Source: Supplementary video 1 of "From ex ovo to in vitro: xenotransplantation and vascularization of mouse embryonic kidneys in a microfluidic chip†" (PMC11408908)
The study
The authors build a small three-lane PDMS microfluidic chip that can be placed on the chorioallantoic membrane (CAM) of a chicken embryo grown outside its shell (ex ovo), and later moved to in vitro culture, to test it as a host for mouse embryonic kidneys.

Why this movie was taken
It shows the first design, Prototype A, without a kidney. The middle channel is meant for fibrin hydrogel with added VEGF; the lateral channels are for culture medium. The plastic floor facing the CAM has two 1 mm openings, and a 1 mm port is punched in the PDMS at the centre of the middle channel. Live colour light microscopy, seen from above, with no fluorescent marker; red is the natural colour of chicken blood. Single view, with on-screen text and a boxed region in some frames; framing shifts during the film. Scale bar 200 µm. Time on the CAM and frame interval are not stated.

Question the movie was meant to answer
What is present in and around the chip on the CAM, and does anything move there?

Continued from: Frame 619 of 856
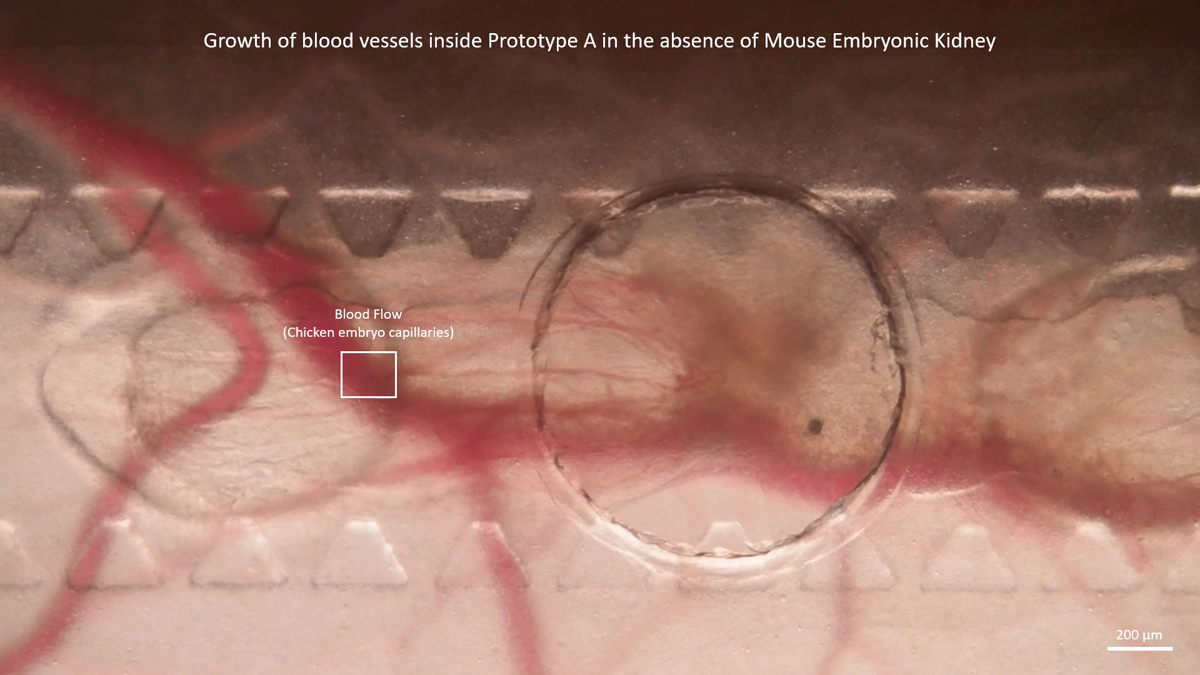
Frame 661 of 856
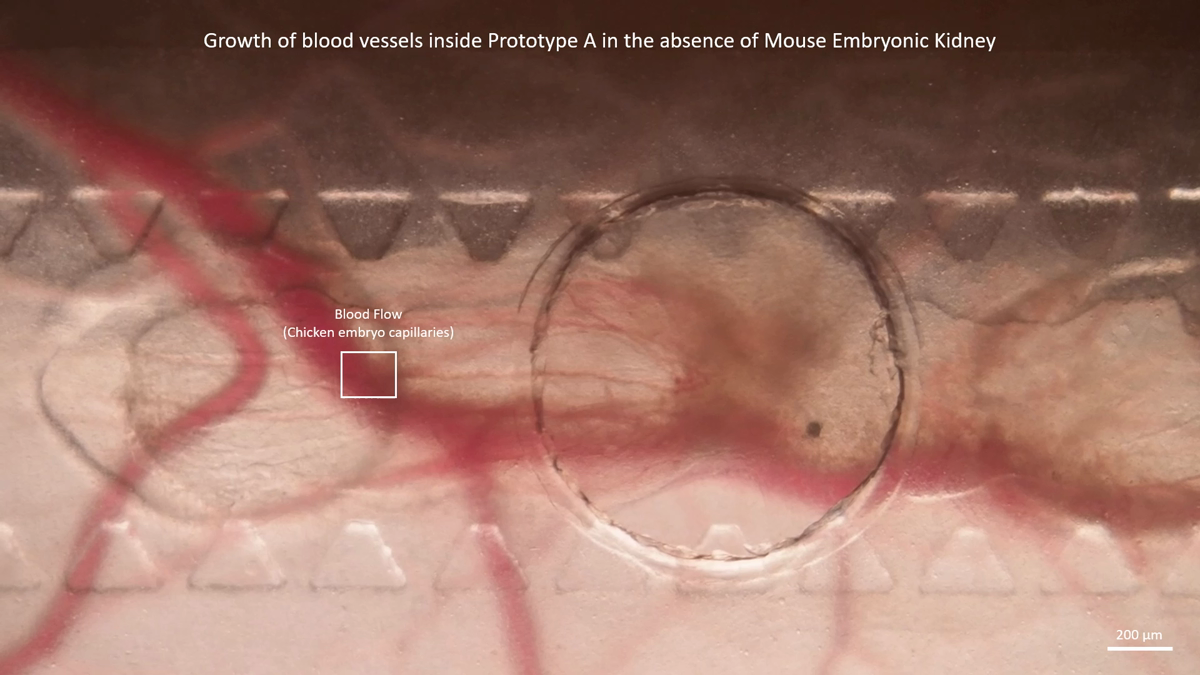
The chick capillaries stay perfused until the film stops: up to about frame 649, red-cell patches advance along the central strand toward the floor opening and the opposite way in the thin vessel over the deep trunk. After that the picture is a held still image, so its stillness reports nothing about the embryo or its blood.

In the live part, trunks keep their calibre, the fine strands reach the same points in the brownish mass, and no blood leaks or drains. CAM and chip stay at rest apart from the joint rocking of under 10 µm about every eight frames, which fits the heartbeat.

The tissue between the port and the floor opening farther from the "Blood Flow" box keeps a diffuse, faint blood tint without distinct strands. This could be a fine capillary plexus, since the CAM is known to carry a dense one beneath its chorionic surface, but out-of-focus vessels or old leaked blood would look similar. Its steady tint argues against fresh bleeding or rapid change in filling. No directed movement can be followed there, unlike in the strands, so its perfusion remains open.

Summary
The chick embryo's heart drives blood through the CAM, whose broad trunks pass beneath the chip, and through fine strands that run from near one floor opening to a brownish mass under the port (frame 1). The strands are sharper than the trunks, so they probably lie nearer the channel, where VEGF in fibrin would be expected to encourage endothelial invasion; any such growth predates the footage. Red-cell patches run along the central strand from the brownish mass toward the opening at roughly 5–10 µm per frame (clearest in frames 21–205 and 505–649), while a thin vessel over the deep trunk carries blood the opposite way. The network keeps its branching and endpoints and no blood leaks. Tissue and chip move as one, with shifts of tens to hundreds of micrometres (209–301, 325–331, 357–371, 403–409, 427–505). Some include a slight turn, suggesting embryo or dish movement; others are straight (233–237, 427–449), suggesting stage or camera shifts. In the rests between them, both rock by about 7–10 µm every eight frames (107–205, 243–265, 371–403, 505–649), probably with the heartbeat. Frames 1–19 and 649–856 are held stills.

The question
Largely answered. Blood-filled chick vessels are clearly present around the chip: broad CAM trunks and much finer strands between an opening and the port. With no kidney, they must be host vessels. Blood moves in the fine strands: uneven packing of red cells travels relative to the walls, in opposite directions in different vessels, which shared motion of the view could not produce. This supports the authors' "Blood Flow" label, although the fixed box began over fine strands (329, 415) and later overlay a broad trunk (447, 535). The strands' position inside the channel is likely, but one overhead view cannot prove depth. The frame interval is not stated, so speed and beat rate in seconds are unknown; at 30 frames per second the rocking would be about 220 per minute, within the 206–231 known for chick embryos on days 11–19 (PMC6891743). Growth was not captured.

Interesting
First, the two sides differ: distinct perfused strands run from one side to the port, but diffuse tint and mottled tissue without visible flow lie on the other. Local CAM supply, VEGF distribution or focus could explain this. The difference is clear, its cause uncertain. Perfused lectin with confocal depth imaging, repeated across chips, would test it.

Second, the central strand carries blood out of the brownish mass, so some vessel must bring blood there. The mass may therefore hold ingrown tissue that joins strands into loops, or hide a branch rising from the trunk beneath; altered fibrin or old leaked blood could still add to its colour. The flow direction is clear, the connection a guess. Intravascular dextran would show the inlet, and histology for endothelium, fibrin and iron would identify the mass.

Third, the strands lie nearly parallel to the channel. Confinement or fibrin tension may guide sprouts, flow along the channel may have kept aligned vessels and pruned others, or existing vessels may have been drawn in. Alignment is clear; guidance is a guess. Daily imaging with labelled fibrin, varying channel width and VEGF, would separate these.

